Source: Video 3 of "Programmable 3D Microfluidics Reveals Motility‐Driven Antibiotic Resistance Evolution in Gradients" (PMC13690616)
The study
The authors use a 3D microfluidic chip in which a migration channel joins a bacteria reservoir to an antibiotic reservoir. They follow single bacteria in gradients of gentamicin, ciprofloxacin or ampicillin, then retrieve cells from the antibiotic reservoir to test them off-chip.

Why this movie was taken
It is one of several showing bacteria inside the antibiotic reservoir at the highest dose, here ciprofloxacin at 100 times the minimum inhibitory concentration (MIC 0.0078 mg/L). The cells are E. coli MG1655 carrying mRFP, so bacteria appear bright on a dark background in fluorescence. Coloured lines are swimming trajectories of tracked cells (Fiji TrackMate); the colours seem only to tell tracks apart. Single panel, focused on the glass substrate. 120 frames, 0.11 s apart according to the methods, about 13 s. Time since the channel was opened is not stated. Scale bar 100 µm.

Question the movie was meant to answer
What do E. coli cells look like, and how, if at all, do they move, in the high-ciprofloxacin reservoir?

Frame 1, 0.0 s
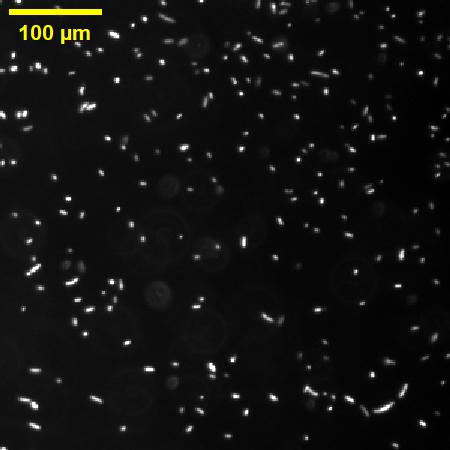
These are E. coli, rod-shaped bacteria that swim by rotating flagella with motors powered by the proton gradient across the inner membrane, alternating straight runs with reorienting tumbles. Ciprofloxacin does not act on that motor. From other work, it traps DNA gyrase and topoisomerase IV on cut DNA; the breaks induce the SOS response, whose product SulA blocks the division protein FtsZ, so a cell that still grows becomes a filament. The movie therefore asks whether cells at about 0.78 mg/L, 100 times the MIC, still have working motors and whether they have kept dividing.

A few hundred mRFP-filled cells already occupy the reservoir, most of them sharp and so at or near the glass, while faint discs and rings are cells higher in the fluid. Most are short, separate rods only a few micrometres long, but a minority are elongated, some about 20 µm, including the curved group at lower right. Those are probably cells whose division is blocked while growth continued, although coarse pixels could merge end-to-end neighbours or stretch a moving cell. Retained mRFP suggests largely intact envelopes, not viability. No tracks are drawn yet, so swimming, drifting and attached cells cannot be told apart.

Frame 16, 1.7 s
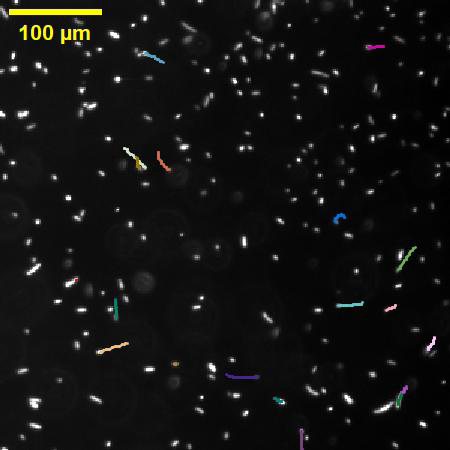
Some of the bacteria are swimming, so their flagellar motors still have a usable proton gradient at 100 times the MIC. Over this interval the longest tracks cover about 30–35 µm, or roughly 18–20 µm/s, within the usual range for E. coli in other work. They are a minority: among cells that can be followed, only about one in eight moved more than 10 µm. Neighbouring swimmers head in different directions while most cells beside them stay put, which argues against bulk flow. Several paths are nearly straight, as in runs; one bends and another curls, which could be reorientation or the curved swimming typical near glass.

Elongated cells swim too. A thin, untracked filament roughly 15 µm long moved along its own axis at about 15 µm/s. A similarly long cell in the curved group slid off at about 7 µm/s past a longer rod that stayed; the tracker drew two tracks on it. Division block, if that made them long, has not stopped their motors.

Motility and DNA damage are probably uncoupled here: flagella assembled earlier can keep turning without intact DNA, though exposure time is unknown. Many stationary rods are probably attached or non-motile. Some untracked cells also shift, so tracks undercount movement.

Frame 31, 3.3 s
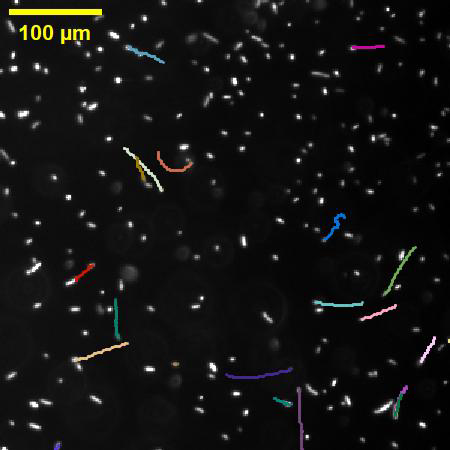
The swimmers are sustaining propulsion and some are switching from local movement to runs, so their motors are still powered several seconds into the record. Tracked fast cells advanced about 19–45 µm in 1.65 s, roughly 12–27 µm/s, again in divergent directions. One cell lingered beside a bright stationary rod until about 2.4 s, then swam off at near 20 µm/s. Another curled almost on the spot before heading away. Both fit a tumble or brief surface or cell contact followed by re-bundled flagella, though bundles are not visible here.

One swimmer made a smooth U-turn, probably from hydrodynamic drag near the glass. That usually gives one handedness, yet other paths bend both ways, so distance from the glass or wobble probably contributes too.

Several of the longest rods stayed in place and many runners are short, but length alone does not decide who swims: the thin filament kept its course at about 15 µm/s, as fast as many short cells, and the elongated cell from the curved group crept on at about 7 µm/s.

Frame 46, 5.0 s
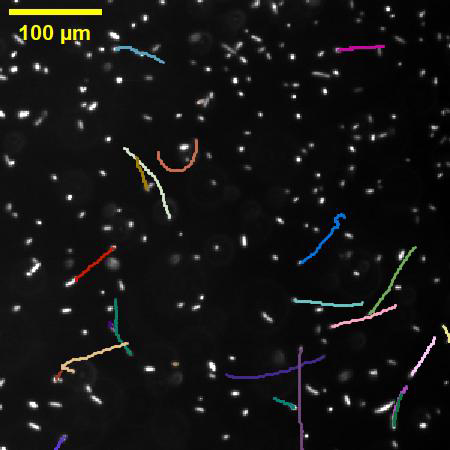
The swimmers keep driving themselves forward, with no general slowing: the faster tracked cells covered about 25–43 µm in 1.65 s, roughly 15–26 µm/s. Others made only about 4–10 µm/s, perhaps from surface drag, weaker bundles or partial attachment. Two cells ran almost straight, one away from the bright stationary rod. The U-turning cell completed its arc and swam on, while two others curved in opposite senses, so near-glass drag alone still does not explain every bend.

The sharp hook near the lower left is probably not a reversal. A second, initially untracked cell swam into the tracked runner at about 4.1–4.4 s; afterwards one cell continued down its side path under a new track and the other carried the old track onward. They probably crossed and the tracks swapped, although a contact-induced turn is possible.

A blurred cell nearby also travelled about 20 µm while its disc shrank, so it was approaching the focal plane: motility extends into the fluid. Several of the longest rods remain in place, but the thin filament swims on into a crowd of stationary cells, and the elongated cell near the former curved group keeps its slow glide, its length unchanged over 5 s, as expected of one body rather than a chance pair.

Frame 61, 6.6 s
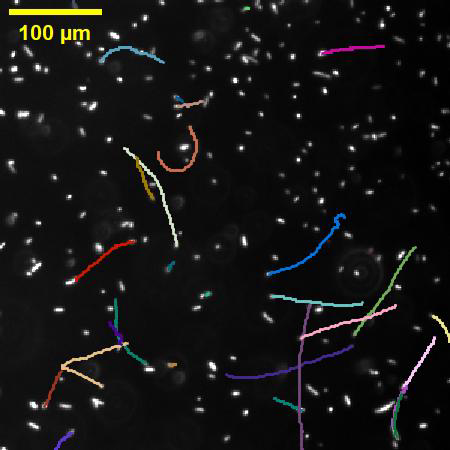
The swimmers keep their motors powered: tracked runners covered about 25–48 µm in 1.65 s (roughly 15–29 µm/s), while slower ones made 5–13 µm/s, again with no general slowdown. A cell beside an angled rod swam clear of it at about 15 µm/s while its neighbour stayed put, so cell contact does not necessarily mean adhesion.

Both cells from the lower-left encounter now run steadily away from each other at about 20 µm/s. That supports two independent cells crossing with swapped tracks, though a contact-induced turn remains possible. Nearby, the blurred cell sharpened into a bright rod about 10 µm long as it moved about 24 µm, so it has probably swum down to the glass, showing that the surface population exchanges with the fluid above. The former U-turner, by contrast, has nearly stopped.

Below them, two separate cells met, briefly resembled one rod about 15 µm long, then overlapped compactly. Apparent filaments can therefore be neighbours, and single frames overestimate division block. The thin filament is different: it threads through stationary cells and keeps its shape. Several other long rods still did not travel, whether because of attachment or weak propulsion.

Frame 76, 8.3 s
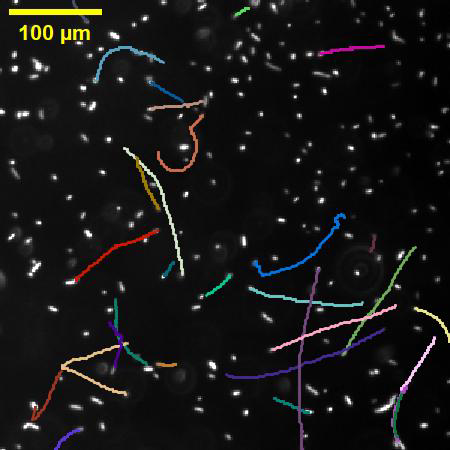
A few swimmers are now changing course abruptly, so some cells seem able to reorient as well as propel themselves. The former U-turner stood almost still for about 0.8 s, then left on a heading about 60° away; the cell that once curled on the spot kinked by about 80° and went on more slowly. Such kinks resemble tumbles, in which one or more motors reverse and loosen the bundle, and both turned against the sense of the earlier smooth U-turn, so near-glass curving does not explain them. So long a halt also allows surface contact, and flagella are not resolved.

Propulsion still shows no general decline: many runners made about 12–24 µm/s, while slower cells made roughly 5–8 µm/s. A cell near the centre left its stationary neighbour at about 18 µm/s.

The apparent reversal at lower left is not one: its track jumps onto a stationary rod in a single frame, while the swimmer itself passes a second rod and emerges beyond it on much the same course. Nearby, a bright rod seemed to lengthen at 7.7–7.9 s before a dimmer cell separated from it. A tracked runner had reached that rod about a second earlier, so it probably slid past; fast apparent elongation cannot be filament growth.

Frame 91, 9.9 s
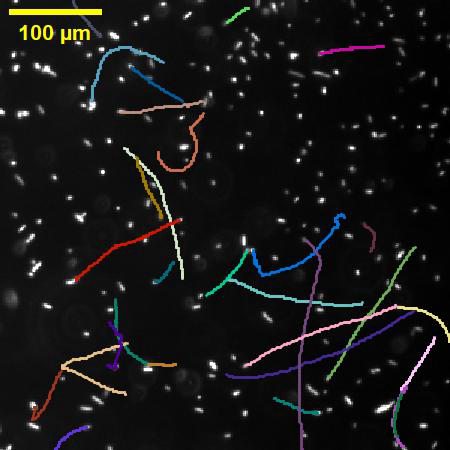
The swimmers keep propelling themselves without general slowing, and some are exchanging between the glass, neighbouring cells and the fluid above. Many tracked runners covered about 25–38 µm in 1.65 s (roughly 15–23 µm/s), still in divergent directions. One fast cell near the centre blurred into a dim disc but kept moving at about 17 µm/s after its track ended. It probably swam off the focal plane, the opposite of the earlier descent, so a track ending need not mean a motor stopping.

Other cells reached stationary neighbours: a slow one lingered beside a bright rod from about 9.4 s, which fits brief contact or the start of adhesion. The former U-turner's track barely advanced after its kink; the cell may have paused or left focus.

Left of centre, the rod-like cell that had come down to the glass swam up to a small stationary cell: together they made a curved shape at 9.4 s, then a compact star, again mimicking a filament. The thin filament, still about 15 µm long, has left the crowd and swims on at about 15 µm/s. Several other isolated long rods stayed put, so division block remains plausible in a minority.

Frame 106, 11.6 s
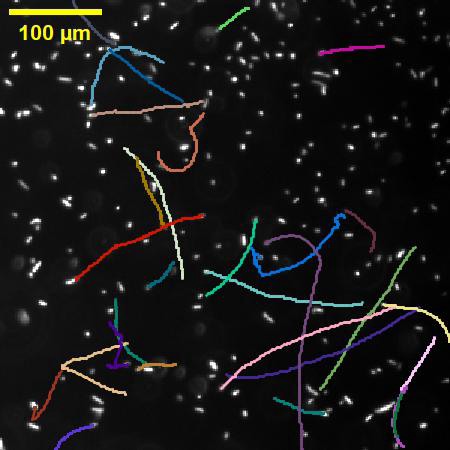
The swimmers stay powered, and near-glass drag now looks like a stronger part of the steering. After an almost straight run of about 200 µm, one cell swept through a broad U-turn at about 27 µm/s without pausing, in the same rotational sense as the earlier U-turner, and several other runners bend that way too. In other work E. coli near a solid surface circle clockwise seen from the liquid side (PMC13078776), because body and flagellar bundle counter-rotate. At least one track still curves oppositely, so height above the glass probably matters. Many runners made about 15–21 µm/s, while some beside other cells slowed to 5–10 µm/s. The cell that once curled now wanders locally near a bright rod, where another runner passed close enough for the tracks to have swapped.

Contact often looks temporary. One cell left a compact cluster just before a steady runner reached it. An apparent long body at upper left came apart as cells left in different directions, one of them a rod about 10 µm long. The star opened too: the rod-like swimmer slid past the small stationary cell, which stayed, and touched a second one. Both shapes were groups, though each included an elongated swimmer. The thin filament met a short rod at about 11.2 s and began sliding past it.

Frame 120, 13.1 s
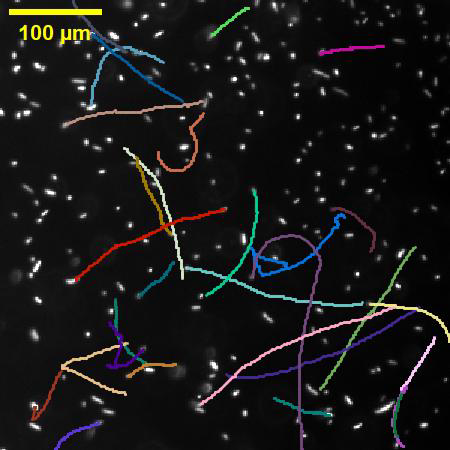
The swimmers remain powered to the end of the 13 s record, so ciprofloxacin at 100 times the MIC has not visibly stalled motors in this subset. Several runners still made about 14–20 µm/s, while others made about 7–10 µm/s. The broad U-turner kept bending the same way at about 26 µm/s, now about half a loop roughly 35 µm in radius, which strengthens the case for hydrodynamic circling near the glass. Several tracked cells have now run for 8 s or more without one sharp turn, long for E. coli, which usually tumbles about once a second in open liquid; nearby glass could be suppressing tumbles.

Contacts keep dissolving. The once-curling cell's track ran about 30 µm away from its bright neighbour, then slowed and bent at the very end, too briefly to tell a tumble from tracking jitter. The filament cleared the short rod and swam on, having crossed about 200 µm at about 15 µm/s. The rod-like cell from the star, about 10 µm long ever since it came into focus, left both stationary cells at roughly 10 µm/s; it is probably one elongated or undivided cell. Other isolated longer rods remain in place. Division block is plausible in swimmers and stationary cells alike.

Motility here does not establish survival: exposure time is unknown, and DNA damage or later regrowth cannot be seen.

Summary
E. coli swim by proton-driven rotation of flagella, a process ciprofloxacin does not directly target. Other work shows that it traps gyrase and topoisomerase IV on cut DNA; the resulting SOS response can block division, so growing cells become filaments. At 0 s, most mRFP-filled cells were short separate rods, with a minority elongated. From 1.7 s, a minority, roughly one followed cell in ten, swam in divergent directions past stationary neighbours, which argues against bulk flow. Many runners made about 12–29 µm/s, others 4–13 µm/s, with no general slowing by 13.1 s. Swimmers included elongated cells: one filament roughly 15 µm long crossed about 200 µm at about 15 µm/s. Most long tracks ran for seconds without sharp turns; two swimmers kinked abruptly by 8.3 s, as tumbling would produce, while smooth U-turns by 6.6 s and after 9 s suggest hydrodynamic steering near glass. One rod-like cell probably descended to the glass by 6.6 s and another left focus by 9.9 s. Cells met and separated repeatedly, and several apparent filaments proved to be groups. Thus a subset stayed motile despite the drug's expected DNA damage.

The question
The movie answers mostly. Motility is clear but limited: about 6–12% of cells that could be followed moved more than 10 µm in 1.65 s. The same measurement gives about 26–31% in the paper's gentamicin reservoir movie and about 1 cell in 57 in its ampicillin movie, so this population sits between them, as the authors' label of low motility suggests. Densities, magnification and perhaps exposure differ, and neither is an untreated control. Morphology is mostly short rods with some long ones; blur and touching cells limit length measurements. At least three elongated bodies swam with unchanged length, so real elongated cells are present, but the movie does not show that division block made them. Attached and non-motile cells cannot be separated. Without exposure time, an untreated control or regrowth, the movie cannot show whether ciprofloxacin altered motility or whether these cells survive.

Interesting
1. Turns share a rotational sense. Among moving cells followed automatically, 35 path segments turned counterclockwise as imaged by more than 20° and 6 clockwise; the gentamicin movie shows the same bias. That fits near-glass drag rather than a drug effect: in other work E. coli circle clockwise seen from the liquid side (PMC13078776), which would look counterclockwise through the glass. The viewing side is not stated. Fairly confident; test with 3D tracking at different heights above the glass.

2. Elongation does not abolish swimming. The filament roughly 15 µm long matched many short runners at about 15 µm/s, another of similar length made about 7 µm/s, and a 10 µm cell about 10 µm/s, while other long rods stayed put. Perhaps a longer body carries more flagella, and attachment rather than weak thrust holds the static ones. Moderately confident that these are single or undivided cells; membrane and flagellar stains, an untreated control and a ΔsulA strain would test it.

3. Sharp turns look rare. At least five tracked cells and the filament ran 8 s or more with none, whereas tracks in the gentamicin movie kink often. Nearby glass can suppress tumbling, but another possibility is that SOS induction disturbs chemotaxis signalling: in Salmonella it blocks assembly of chemoreceptor clusters (PMC4718596). If so, these cells could swim well yet steer poorly. Low confidence, because crowding and track swaps add false kinks in the gentamicin movie. Compare tumble rates in untreated, ciprofloxacin-treated and SOS-deficient cells at equal density, and test their response to an attractant.

